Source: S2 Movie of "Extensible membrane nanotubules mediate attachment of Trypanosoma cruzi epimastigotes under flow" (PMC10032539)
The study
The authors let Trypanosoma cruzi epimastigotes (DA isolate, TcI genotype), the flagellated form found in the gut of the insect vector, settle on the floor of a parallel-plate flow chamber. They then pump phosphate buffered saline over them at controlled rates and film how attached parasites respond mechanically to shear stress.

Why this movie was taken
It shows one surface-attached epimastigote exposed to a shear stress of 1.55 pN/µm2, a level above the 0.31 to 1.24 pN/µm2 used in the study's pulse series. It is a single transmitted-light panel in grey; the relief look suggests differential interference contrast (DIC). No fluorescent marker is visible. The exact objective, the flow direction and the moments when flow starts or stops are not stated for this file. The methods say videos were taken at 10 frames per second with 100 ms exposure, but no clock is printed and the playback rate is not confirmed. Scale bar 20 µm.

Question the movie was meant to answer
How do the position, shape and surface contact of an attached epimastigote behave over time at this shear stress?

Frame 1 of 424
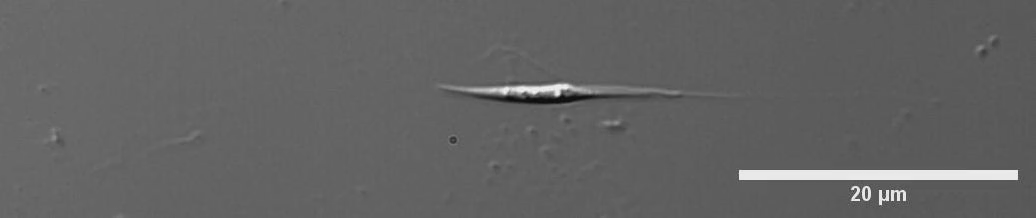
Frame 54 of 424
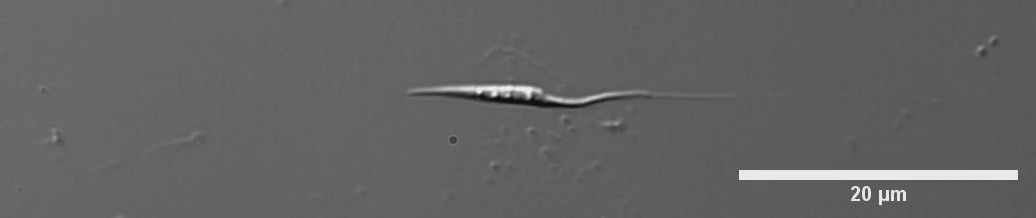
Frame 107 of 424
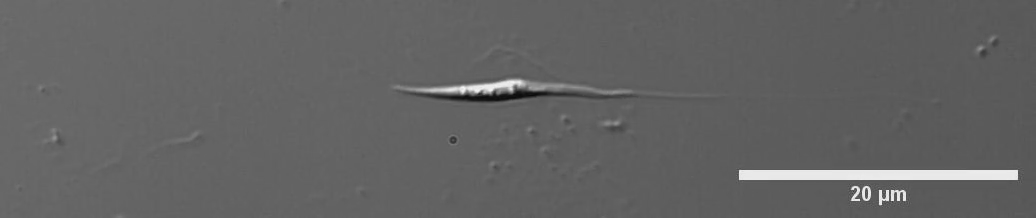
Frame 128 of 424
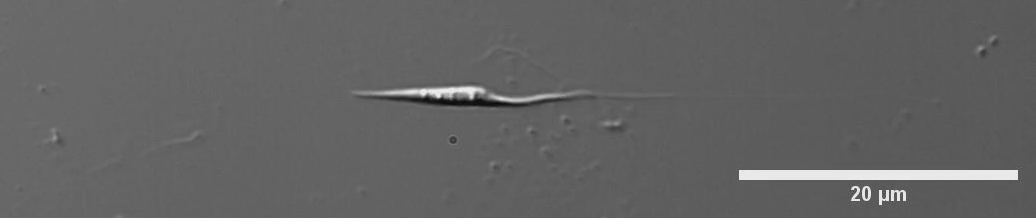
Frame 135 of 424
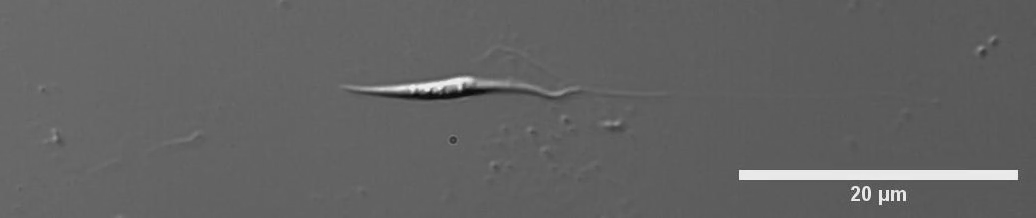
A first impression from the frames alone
Tether lengthens by about 40 µm with no visible cost to the cell. Frames: a faint line with a distant, nearly fixed far part persists while its near end retreats about 40 µm, and granule spacing and body outline stay intact in clear views. Known: trypanosome surface membrane lies over a tight microtubule corset, and the flagellar membrane closely surrounds the axoneme. Inference: if the line is membrane, it needs a reservoir or flow, perhaps from the flagellar pocket, surface folds or along the flagellar membrane. Unbeading, unbroken lengthening of this extent under fluid drag deserves an explanation. Secreted polymer or glycocalyx material is an alternative.

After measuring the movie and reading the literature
Parasite's membrane thread stretches 40 µm without breaking
A Chagas parasite pushed by flowing fluid backs away about 40 µm while a hair-thin thread from its flagellum keeps it moored; the source paper already reports such membrane threads, and this movie is too coarse to show whether the cell loses membrane in the process.

An epimastigote of Trypanosoma cruzi moored by its flagellum is pushed backwards by flow. The first reader saw a faint line lengthen about 40 µm with no visible cost to the cell.

What could not be tested comes first. This cell has no membrane dye, no electron micrograph and no bleaching, so neither the line's make-up nor the source of its material can be read from this movie. 'No cost' is properly tested in none of three movies.

The lengthening is real in this one cell. The flagellar front retreats 39.6 µm, and its distance to the far spot rises from about 19 to 58 µm. Averages show the line above control strips on floor the cell had left, though detection of the far stretch is weaker late on. The line shifts with the cell, debris is still and no frames repeat. Continuity through the blurred burst is inferred. A lengthening thread appears in two of three movies; in S3 the cell is displaced and returns but no thread is visible.

The line is not one even thread. A much stronger segment joins the flagellum, and its outer end moves 6-7 µm toward the cell in two of two episodes. The authors show this as a second filament. Its end lies slightly beside the main thread, which speaks against a sliding junction and leaves a creeping pad as the simpler reading.

Nor is the outline unchanged. Late in the movie the body measures 9-17% shorter and 8-13% wider, and its surface proxy is 13-16% smaller, while body plus flagellum falls only 1.5-5%. Cell roll probably explains this, but I cannot prove it. At the paper's 40 nm diameter, 40 µm of tube needs 5 µm², about a tenth of a crude cell surface, too little for these outlines to settle. It is comparable with most of one flagellum's membrane, so slack or membrane flow is required; from where is unknown.

The paper supports a membrane tube on sibling cells by dye and electron microscopy, shows reversible lengthening, says the soma does not extend, gives lengths to 100 µm and invokes membrane reservoirs. Neutrophils under shear draw similar tethers fed from folded membrane.

Verdict: real, already in the source paper, low interest. Left over are a rough area budget and one cell's moving second attachment, cause unknown.

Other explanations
Floor scratch or old trail: under 2%; the line appears after the cell leaves and tilts with it.
Secreted polymer or glycocalyx: about 4%; DIC cannot exclude it in this cell; dye and SEM of sibling cells argue against it.
Main far end slips: under 3%; far spot stays near x 937. The near segment's outer end does move.
The cell pays a visible price: about 25%; body shorter and wider late. Roll or refocusing after the burst is simpler but unproven.
One uniform tether: disfavoured by the contrast step and by the authors' two-filament reading.

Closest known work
PMC10032539 (source, opened): nearest by far; same cells, movie, filaments, dyes, lengths, reversibility, reservoir idea. Left as new: only a rough area budget and the measured movement of the second filament's outer end in one cell.
PMC8230032 (opened, passages): neutrophil tethers fed from a membrane reservoir of folded microvilli, may coalesce; different cell.
PMC4928115 (opened, passages): rolling neutrophils make load-bearing tethers 2-30 µm long; different cell.
PMC10734937 (opened, passages): trypanosomatid attachment plaques; returned passages do not describe flow-drawn tubes.
PMC4870996 (abstract only): T. brucei flagellar membrane fusion; not force-drawn.

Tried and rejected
Single-threshold tip and thick-end tracking failed in frames 190-240 and was not used there. The first line search caught debris at y about 111 and was repeated with narrower rows and control strips. Whole-mask area was rejected because the flagellum bends out of the mask. S1 mask length unusable after frame 211. Search for a separate thin line under the thick segment was inconclusive. Corrected from my first draft: the segment's end is not in line with the thin thread, and the body proxy loss of 13-16% is now stated.

